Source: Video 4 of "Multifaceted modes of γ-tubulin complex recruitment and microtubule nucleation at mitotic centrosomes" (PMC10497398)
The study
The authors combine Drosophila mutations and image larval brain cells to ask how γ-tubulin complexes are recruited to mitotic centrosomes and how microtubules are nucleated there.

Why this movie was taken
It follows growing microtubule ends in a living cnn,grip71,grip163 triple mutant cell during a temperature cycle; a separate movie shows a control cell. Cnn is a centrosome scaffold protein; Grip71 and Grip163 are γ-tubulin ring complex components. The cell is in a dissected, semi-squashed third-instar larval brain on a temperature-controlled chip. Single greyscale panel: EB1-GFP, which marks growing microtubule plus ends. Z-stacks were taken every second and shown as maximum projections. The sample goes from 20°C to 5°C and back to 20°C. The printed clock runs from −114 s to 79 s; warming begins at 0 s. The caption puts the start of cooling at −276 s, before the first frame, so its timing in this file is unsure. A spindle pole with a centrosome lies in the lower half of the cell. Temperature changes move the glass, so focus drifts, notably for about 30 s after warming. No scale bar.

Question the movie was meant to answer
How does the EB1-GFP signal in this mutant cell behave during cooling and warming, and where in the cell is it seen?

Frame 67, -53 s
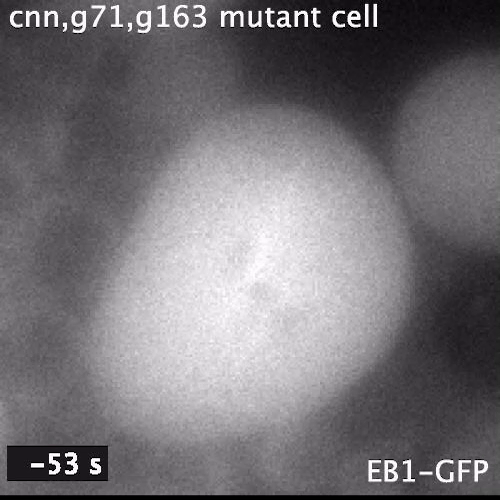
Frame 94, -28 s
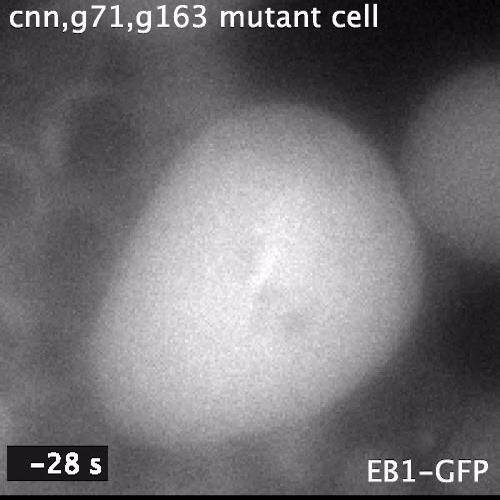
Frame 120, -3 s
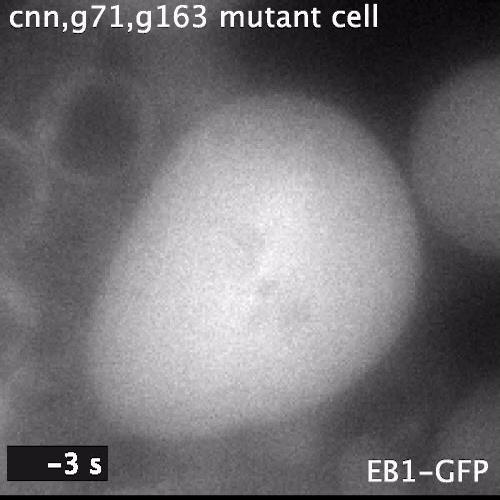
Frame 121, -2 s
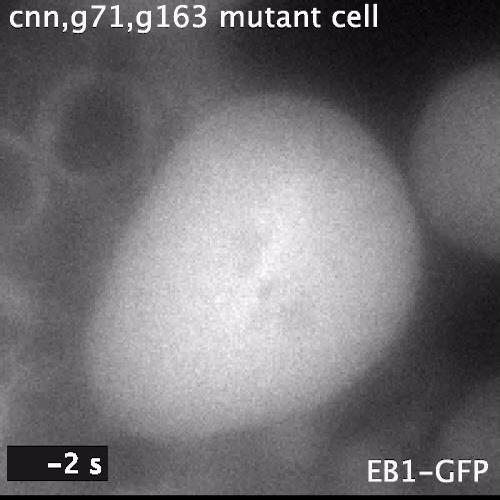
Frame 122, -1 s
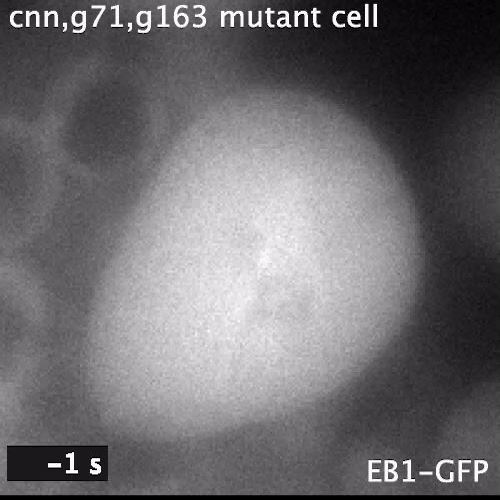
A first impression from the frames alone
A faint axial EB1 band survives the cold and coincides with the brightest early regrowth. Frames: while EB1 is otherwise diffuse, a short band stays in place between the pockets from about -62 to -1 s. Its orientation is close to the spindle axis, and it passes between pockets lying in an oblique row. After warming, a focus appears there at 1 s and a compact bright mass is in nearly the same place at 7 s. Known: kinetochore fibres are relatively cold-stable, and EB1 can bind lattice weakly. Inference: a cold-stable bundle, either a kinetochore fibre or a bridging fibre crossing the chromosome plate, may act as a seed. That would make part of the 'chromosomal' restart elongation rather than new nucleation.

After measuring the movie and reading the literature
Faint spindle strip survives cold, not main seed
In one chilled mutant fly brain cell whose growing-microtubule signal was said to vanish completely, a thin strip about 5 micrometres long stays faintly lit until rewarming, but the brightest early regrowth starts to one side of it.

Two tests come first. The claim that the strip seeds regrowth would need cutting it, or a microtubule and kinetochore label; neither is possible here. The one available test, whether early foci favour the strip, came out against: 3 of 5 foci at 2 s lie within 12 px of it, about what chance allows (P=0.08-0.11), and the brightest lies about 40 px away.

What is seen, in 1 of 1 mutant EB1 cell: when cooling stops the comets, the EB1 signal does not become wholly diffuse, as the caption says. A thin straight strip, about 5 um long, stays along the spindle from -74 s until just before warming. It is only 4-6% above cytoplasm, yet exceeds all 1,500 comparison segments in the cell. It occupies the place of the bright bundle present before, and its upper part fades while the part between the dark, presumably chromosomal, pockets persists. The pockets exaggerate contrast there, but the strip continues beyond them as a two-sided ridge. The published still at -77 s is blurred and hides it.

What is inferred: a residual cold-resistant microtubule bundle with weak EB1, perhaps a kinetochore fibre. A second mutant cell keeps faint fibre signal with a microtubule marker to the last cold frames, though a fixed trace missed it. The control EB1 cell has no strip above its off-axis noise, and an injected 4% strip was recovered; its cold period was shorter, which makes absence more telling, but focus may differ. Against specificity, the control microtubule-marker cell keeps a weak 2% axial trace, so dependence on the mutation is not shown. Fixed cells after 40 min on ice show no clear bundle, so it is probably slow to disassemble rather than permanent.

On warming, the centrosome and two foci on or near the strip appear together at 1 s. From 2 to 4 s an off-strip cluster is brighter. The compact mass at 7 s stands alone because focus moved; the others return one frame later. The control also fires several foci at 1 s with no strip detected. So the visible strip is not needed for general restart, although some band-side foci may be elongation.

The paper already reports slow, sometimes incomplete loss at mutant centrosomes, and k-fibre remnants after cold are noted in fixed fly S2 cells (PMC9323100). What remains new is EB1 live on such a remnant, in one cell: a small correction to a caption and a caution for regrowth assays, not a new mechanism.

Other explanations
1. Contrast or soluble EB1 in a cleft between pockets: about 18% as sole cause. FOR: the brightest, longest-lasting part lies between pockets; contrast is only 4-6%. AGAINST: the ridge continues outside them, brighter than both sides, and descends from the earlier bundle.
2. EB1 on a non-microtubule scaffold: about 10%. FOR: no tubulin channel. AGAINST: V2 fibre remnants with a microtubule marker, in another cell.
3. Compression, noise or a bad frame: under 2%. AGAINST: 5 of 5 blocks, above 1,500 of 1,500 null segments.
Seeding (separate question):
4. Band as main seed of the chromosome-side restart: under 15%. FOR: 3 of 5 foci at 2 s, and 1 of 2 at 1 s (second at 13-15 px), are within 12 px. AGAINST: that proximity is not above chance (P=0.08-0.11), the brightest focus is about 40 px away, and V3 lights several chromosome-side foci with no band detected before. Registration differs by up to about 20 px between methods, but none brings that focus within 35 px.
5. Regrowth begun at several separate sites, near chromosomes: favoured, about 70%. FOR: several foci within 1-2 s. AGAINST: no chromosome marker, and short undetected remnants could seed any of them.

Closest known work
Nearest opened: PMC9323100 (word search). Drosophila S2 cells after 3 h on ice: more than 90% fully depolymerised, a few with dull tubulin at centrosomes or 'the remnants of the k-fibers'; Eb1-GFP marks spindle microtubules and regrowing kinetochore-driven ones, and is not at kinetochores when the spindle is fully depolymerised. Same: occasional k-fibre remnants after cold in fly cells. Differs: fixed remnants, other cell type, no live EB1 through the cold, no gamma-tubulin-complex mutant.
PMC10497398 (source, opened): slow, sometimes incomplete cold loss at mutant centrosomes; differs in place, and says the EB1 signal goes fully.
PMC9365851 (opened): EB3 and an EB-free zone on human k-fibres; no cold passage returned.
PMC4894954 (abstract only): extended EB1 structures on the lattice; no cold. PMC5544769 (abstract only): human k-fibre stability.
Left as new: EB1-GFP seen live on a residual bundle for about 70 s in the cold, in one cell. Relative cold stability of k-fibres is established knowledge.

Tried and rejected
Whole-cell segment scans in V1 and V2 picked edges and neighbouring cells and were discarded, replaced by central-ellipse scans and a shift-tolerant V2 trace. A fixed V2 trace gave near-null values because the fibre moved. The first V4 null overlapped the band and was higher than the band's own score at maximum; repeated with overlap excluded. The V2 search picks its best position, so its null was searched comparably, but over its own range of shifts. Early-focus offsets used three registrations that disagree by up to about 20 px. 'Control shows nothing' was narrowed after a check: V1 has a 2% axial trace, and V3 an axial 2.2% segment early that does not exceed off-axis noise. 'Only the centrosome-free half keeps a fibre' was dropped: V2 retains signal on both sides.

